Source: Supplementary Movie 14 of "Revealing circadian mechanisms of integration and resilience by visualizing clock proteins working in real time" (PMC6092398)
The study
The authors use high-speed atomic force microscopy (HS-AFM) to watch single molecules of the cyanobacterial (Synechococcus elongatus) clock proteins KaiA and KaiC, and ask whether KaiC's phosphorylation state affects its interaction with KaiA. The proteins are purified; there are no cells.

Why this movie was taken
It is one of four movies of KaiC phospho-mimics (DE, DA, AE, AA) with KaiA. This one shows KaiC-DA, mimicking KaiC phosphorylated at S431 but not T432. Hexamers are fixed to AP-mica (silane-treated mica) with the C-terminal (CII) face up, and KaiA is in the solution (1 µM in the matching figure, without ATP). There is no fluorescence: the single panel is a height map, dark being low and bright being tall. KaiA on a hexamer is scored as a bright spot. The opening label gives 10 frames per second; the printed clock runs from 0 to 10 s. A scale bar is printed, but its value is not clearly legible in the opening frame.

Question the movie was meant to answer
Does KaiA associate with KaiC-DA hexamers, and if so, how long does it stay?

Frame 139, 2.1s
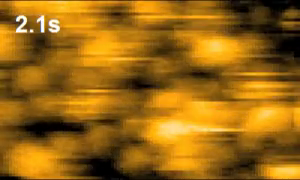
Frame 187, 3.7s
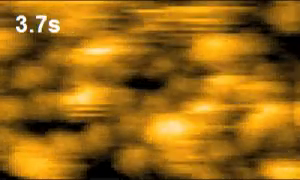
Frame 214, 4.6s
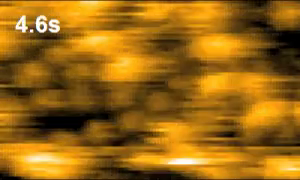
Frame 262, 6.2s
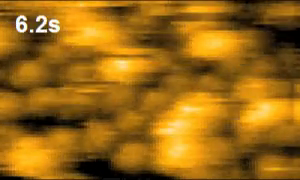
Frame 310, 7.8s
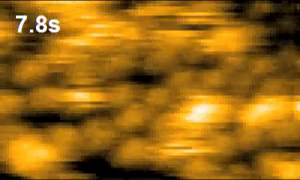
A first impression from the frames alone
Height moves round three adjacent hexamers almost one at a time, as if one KaiA were handed between them. Seen: the upper site is tall at 1.1-1.4 s, the lower neighbour dominates from 1.8 to about 4.3 s, the gap-side site from 4.6 to about 6.4-6.8 s, the lower neighbour again weakly at 7.1-7.8 s, and the upper site from 8.9 s. Overlaps are brief and mostly streaky (lower site at 4.3 and 6.4 s, and at 9.6 s). Inference: independent arrivals from 1 µM KaiA should often overlap. Near-exclusive occupancy would fit one retained KaiA passed between neighbouring flexible CII tails, or neighbours blocking each other. Local hopping would lengthen apparent residence in a crowded layer and bias dwell times measured per hexamer. Three sites over 10 s are few, so chance is not excluded.

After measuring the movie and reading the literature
Clock protein seems passed between neighbours; probably chance
Three nearby KaiC rings in one ten-second AFM movie do become tall largely in turn, but in 6 of 100 scans two are firmly tall at once, and their turn-taking is not significantly stronger than randomly shifted timing gives.

KaiA dimers bind the C-terminal tails of KaiC hexamers and appear in AFM as bright caps. The first reader saw three KaiC-DA hexamers become tall in turn and proposed one KaiA being handed round. Direct tests (counting KaiA, varying concentration or spacing) cannot be run on these files.

The sequence is real. In 100 drift-corrected scans the upper hexamer is tall until 1.4 s, the lower one unevenly from 1.7 to 4.3 s, the gap-side one from 4.1 to 6.9 s, the upper one again from 8.8 s. The lower and gap-side sites are 20 nm apart, so not direct neighbours.

The turn-taking is weaker than the stills suggest. Two sites are firmly tall together in 6 of 100 scans: lower and gap-side at 4.1-4.3, 4.7 and 6.9 s, upper and lower at 9.6 s. One KaiA cannot do that unless it bridges both or moves within a scan. Shifting traces in time gives 12.0 such scans (p=0.19; 0.12-0.19 over thresholds): fewer overlaps than expected, but not significantly. Upper against lower is nominally anticorrelated (r=-0.38, p=0.018), one of three pairs picked after viewing; reversing one trace gives a stronger value. In favour of handover, lower-to-gap-side passage at 4.0-4.3 s is continuous, and the lower site is raised at 6.9-7.1 s as the gap-side one empties.

Across 13 DA pairs 8.7-16 nm apart, handovers number 8 against 15.9±4.2 by chance, and co-occupancy is at chance. The deficit is unexplained and does not fit simple independence either. AE (10 pairs) and 81% phosphorylated wild type (16 pairs) are at chance. DE (18 pairs) shows an excess, 30 against 13.8±4.1; distant pairs rise too and many events fall in scans with line glitches, but I did not retest without those scans. Adjacent hexamers can stay bound together (wild type; Fig. 3b), against strict exclusion.

Sensitivity is limited: injected hops after 60% of releases were recovered in DA, after 30% were not; wild type recovered both. Frequent handover is disfavoured in DA, occasional recapture is not.

The paper scores dwell times per hexamer by eye and, in the figures and passages I looked at (Figs 3, 5, Supplementary Fig. 4, Methods), does not analyse neighbours. Its DA dwell histograms have tails of several seconds, so 2.9 s is not exceptional. No search result described KaiA transfer between hexamers.

What is seen is an ordered but overlapping sequence at three sites; the cause is untested. Chance ordering of ordinary binding is the best reading, about 75%.

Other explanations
1. One KaiA handed between hexamers: about 10%. For: L to G is nearly continuous at 4.0-4.3 s; U to L has a gap of about 0.3 s; when G empties after 6.9 s, L reads 150, 144 and 135 at 6.9-7.1 s, so it could have received it briefly. Against: L and G are tall together for three scans at 4.1-4.3 s and again at 4.7 s, which needs two KaiA, bridging, or movement within a scan; L and G are 20 nm apart; U's return at 8.8 s has no steady donor (L flickers, last 145 at 8.4 s); no handover excess in 13 DA, 10 AE or 16 WT81 near pairs. 2. Neighbours blocking each other: about 7%. For: U-L r=-0.38; fewer overlaps than expected in the triple; DA handover deficit. Against: adjacent hexamers stay tall together in WT81 at 8.8-9.9 s and Fig. 3b; near co-occupancy is at chance in DA, DE, AE and WT81. 3. Levelling, tip or drift artefact: about 5% as main cause. For: whole-line jump at 4.6 s (L reads 73); tip-broadened signal reaches control discs (r 0.84 and 0.39 with L). Against: bound jumps are about 80-100 grey. 4. Tip pushing KaiA to a neighbour: about 3%, not testable here.

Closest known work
PMC6092398 (opened): nearest; same molecules and movie, repeated transient KaiA binding per hexamer. Left as new only the neighbour-timing question, which my tests do not support. PMC6549140 (opened, passages): mainly 2:6 KaiA-KaiC (one dimer per hexamer) with minor 4:6; nothing on transfer in the passages read. PMC7496922 (opened, one passage plus abstract): HS-AFM can disrupt streptavidin-biotin binding; a tip caution. PMC4557296 (not opened, abstract): HP1alpha rapidly rebinds neighbouring sites on chromatin; same idea, other system.

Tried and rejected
Circular-shift nulls at five thresholds and a time-reversed trace. First near/far handover test unusable for DE (ordinary hexamers detected); repeated after per-scan median removal and with sites at least 8.7 nm apart. DE still gave an excess: 30 against 13.8±4.1, p=0.001 (18 pairs), and 19 against 7.5±3.0 at a higher threshold, with distant pairs also up (204 against 166.2±14.3, p=0.009; 104 against 87.6, p=0.062). Many listed DE events are reciprocal same-row pairs in scans with line streaks or offsets (0.3, 1.9, 2.7, 5.6, 5.9 s). I judge it mainly artefact, but glitch scans were not removed and retested, so it remains a measurement against my reading. WT81 near excess (18 against 11.2, p=0.037) faded with wider-spaced sites (17 against 11.9, p=0.13). Positive control, one random run per setting, on the a check sites only: DA recovered 60% hops (39 against 23.2±4.1) but not 30% (16 against 14.9); WT81 recovered both (28 against 17.1, p=0.008; 27 against 16.5, p=0.003). An earlier draft of mine said nothing received G's release at 7.0 s and that L fell to near rest three times; the traces do not support either and both are withdrawn.

